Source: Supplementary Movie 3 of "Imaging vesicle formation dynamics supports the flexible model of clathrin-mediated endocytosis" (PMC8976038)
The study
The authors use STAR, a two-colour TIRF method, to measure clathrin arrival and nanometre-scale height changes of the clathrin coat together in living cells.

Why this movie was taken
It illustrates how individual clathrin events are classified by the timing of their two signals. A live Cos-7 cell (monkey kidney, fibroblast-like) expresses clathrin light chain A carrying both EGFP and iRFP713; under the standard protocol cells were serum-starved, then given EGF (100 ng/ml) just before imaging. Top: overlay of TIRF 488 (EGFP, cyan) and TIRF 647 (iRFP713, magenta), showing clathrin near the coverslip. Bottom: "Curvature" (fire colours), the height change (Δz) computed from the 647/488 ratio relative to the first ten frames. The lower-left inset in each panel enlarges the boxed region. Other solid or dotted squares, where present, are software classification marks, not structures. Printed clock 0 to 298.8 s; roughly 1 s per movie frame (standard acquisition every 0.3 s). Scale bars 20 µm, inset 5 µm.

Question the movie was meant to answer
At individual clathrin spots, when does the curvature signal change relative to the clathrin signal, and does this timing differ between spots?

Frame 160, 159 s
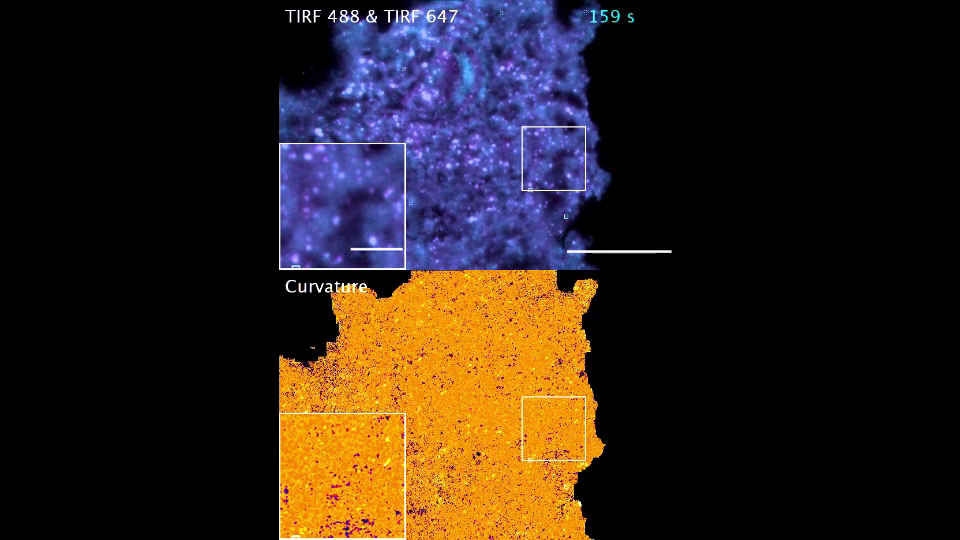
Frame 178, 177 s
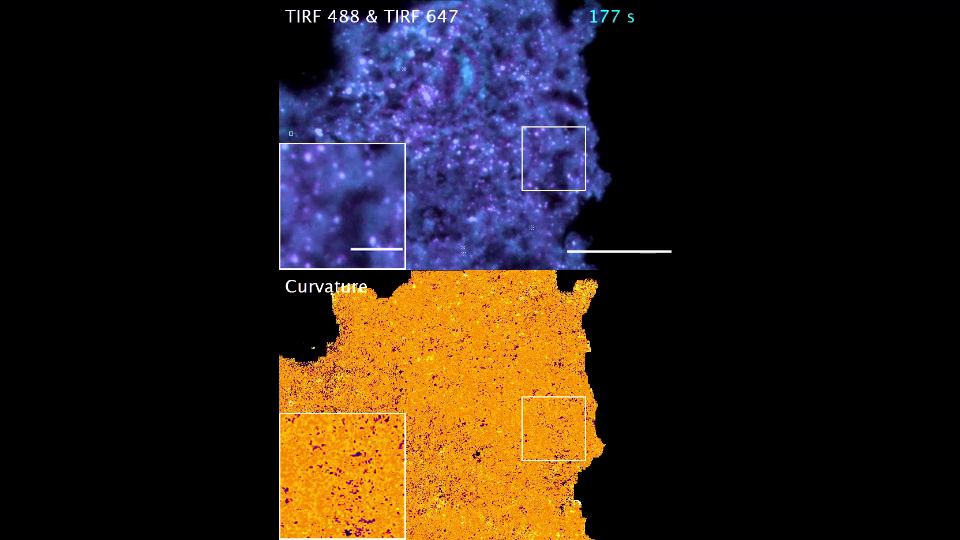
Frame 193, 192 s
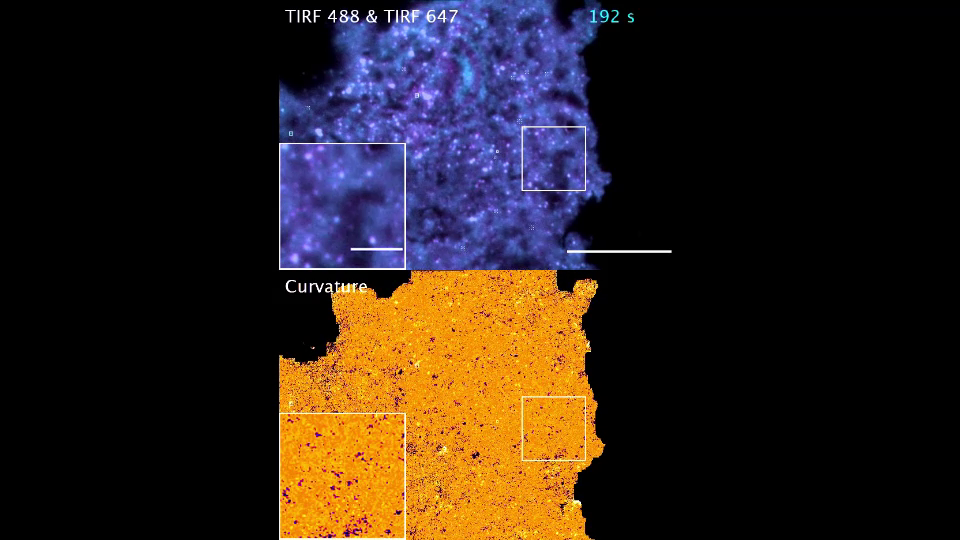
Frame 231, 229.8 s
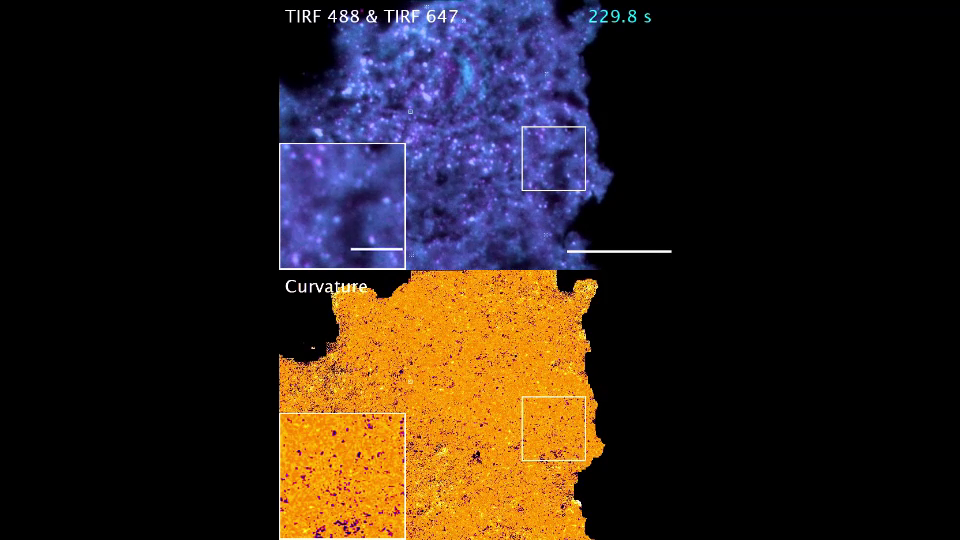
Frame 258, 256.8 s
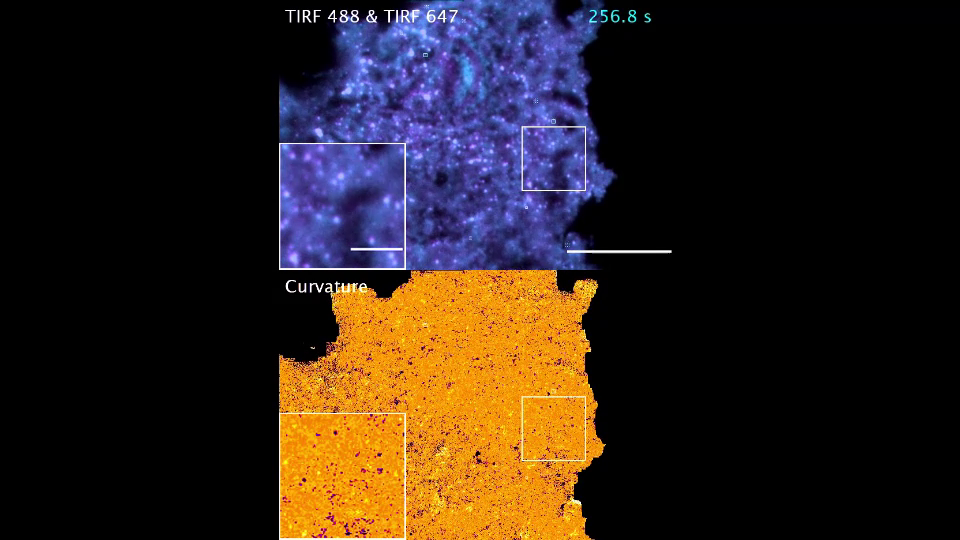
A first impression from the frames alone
A round clathrin-free patch opens and sharpens in the adherent membrane. Seen: membrane that carries ordinary haze and puncta early on develops a small dim area by about 150-180 s. It becomes round and sharply bounded by about 230 s and is the darkest spot inside the cell at the end, about 3 µm across. Puncta and haze are both lost, unlike the loss of single coats, and neighbouring coats persist. The height map shows a compact rise along one flank from about 175-187 s. Inference: the ventral membrane may be lifting off the coverslip, a vacuole or macropinosome-like body may be pressing down and excluding cytosolic clathrin, or an actin-rich adhesive structure such as a podosome may be excluding coats. EGF is known to stimulate macropinocytosis and actin remodelling, but nothing here labels either. The steady growth over about two minutes suggests an active or mechanical process rather than chance coat turnover.

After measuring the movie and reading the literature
A dark round patch opens under a cell
In one of three filmed monkey cells, a patch about 3.5 micrometres wide gradually lost nearly all of its clathrin glow at the glass over about three minutes while one small clathrin spot stayed near its centre; the cell may have backed away from the glass there, but this was not tested and one label cannot say.

What could not be tested comes first: no membrane dye, interference image, fluid marker or actin marker is present, and no unstimulated control was among the movies. The cause is therefore open, and any link to EGF is speculation.

What is seen is solid, but it is one event in one of three filmed cells. Light from labelled clathrin fades over a small interior area, starting around 90-130 s. By the end the area is 3.6 µm wide, still growing, and about as dark as the haze just beyond the cell edge. Elsewhere in the measured interior nothing fell below 0.71 of its starting brightness; the patch fell to 0.22. Drift is at most 0.25 pixel and sharpness is constant.

Two details of the first description change. The patch is not free of clathrin: a spot present in the first frame is found within one pixel in all 15 sampled windows. It fades to a seventh of its contrast around 220 s, then brightens again, so it may be one coat or two in succession. And the height map shows one side up and the other down, which small colour misalignment and nearly empty pixels may partly produce.

The leading guess is that the underside of the cell backs off the glass. The patch begins broad and shallow and then deepens, which argues against a hole cut through the cell at the start, and green is lost more than red. In Movie 2 one similar-sized site loses about 60% of its green and a third of its red, its height value rises, and most of it recovers within about a minute.

Several measurements go the other way. Most pixels in the main patch show no raised height value. Pixels at a Movie 1 cell margin that merely lose light also read high. At equal green, patch pixels are no redder than off-edge pixels. The Movie 2 red loss is smaller than wavelength alone predicts, suggesting leftover background, and its widefield signal dipped too. A vacuole or organelle pushing cytoplasm aside therefore remains a serious rival, and a through-hole remains possible at the end.

The parts of the paper examined, including Figs 1-3, do not report the event; Figs 4-6 and the supplementary figure pages were not opened. Of the papers opened, toxin-induced tunnels are nearest and differ in cell, trigger and onset. What is left as new is one persisting spot in one growing patch: modest, and unexplained.

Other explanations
1. A vacuole, macropinosome or organelle displacing clathrin-bearing cytosol, about 30%. For: round, smooth growth, EPI dip in Movie 2, no clean height rise in the main movie. Against: the coherent height rise in Movie 2, though not specific; no vacuole label. Untested.

2. Hole through the cell (transcellular aperture), about 10%. For: final darkness and colour match the off-cell halo; round; growing. Against: wide but shallow for the first minute, whereas a micron-wide hole would be dark at once; a spot stays in the middle. Could be the end stage.

3. Actin-rich adhesive structure (podosome or rosette), about 8%. For: central point with dark ring. Against: 3.6 µm and still growing; the centre is a clathrin punctum present from frame 1; haze is lost too. No actin marker.

4. Technical (local bleaching, dirt, display), under 5%. Against: different position from the other movies' events, delayed onset, growth, no drift or focus change; the Movie 2 example recovers. Channel misregistration of about 0.2-0.3 px and near-zero division probably explain part of the dipole in the height map (inference), not the dark patch itself.

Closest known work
Nearest opened besides the source: PMC10959525 (passages), toxin-induced transcellular tunnels in endothelial cells, up to 10-20 µm. Same: a round opening that widens. Differs: endothelial cells, RhoA inhibition, full holes; here the onset is wide and shallow and no toxin is used.
PMC11542918 (opened, passages): micron-scale vacuoles by a macropinocytosis-like route. Differs: hours, actin drug, suspended cells; adherent cells did not form the giant vacuole.
PMC8976038 (opened): same data; does not report the patch in the parts read.
Abstract only: PMC4361759, nm-scale transverse motion of micrometre-size membrane zones seen by interference microscopy, with TIRF used in T cells; the closest in kind but smaller. PMC5490010, PMC10656516, PMC7140849: leads only.
Left as new: only the combination of a growing clathrin-poor patch with a punctum persisting at its centre, n = 1. Not found in ten searches of titles and abstracts, which is weak evidence of absence.

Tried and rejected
- Red/green slope in the core as proof of lifting: 1.25-1.53 depending on assumed offset; clipping, offset and chroma blur make it indecisive.
- Height map as proof of lifting: rejected.
- Equal-green colour comparison: hole looks like off-edge pixels, not redder.
- Movie 1 detections at (315,100) and (297,120) are at the cell margin and (425,19) at the title/cell boundary; its dark patch near (513,128) is present from frame 1.
- Movie 2 detection at (412,58) has a near-zero 488 surround and was not counted.
- Defocus, drift, global bleaching.

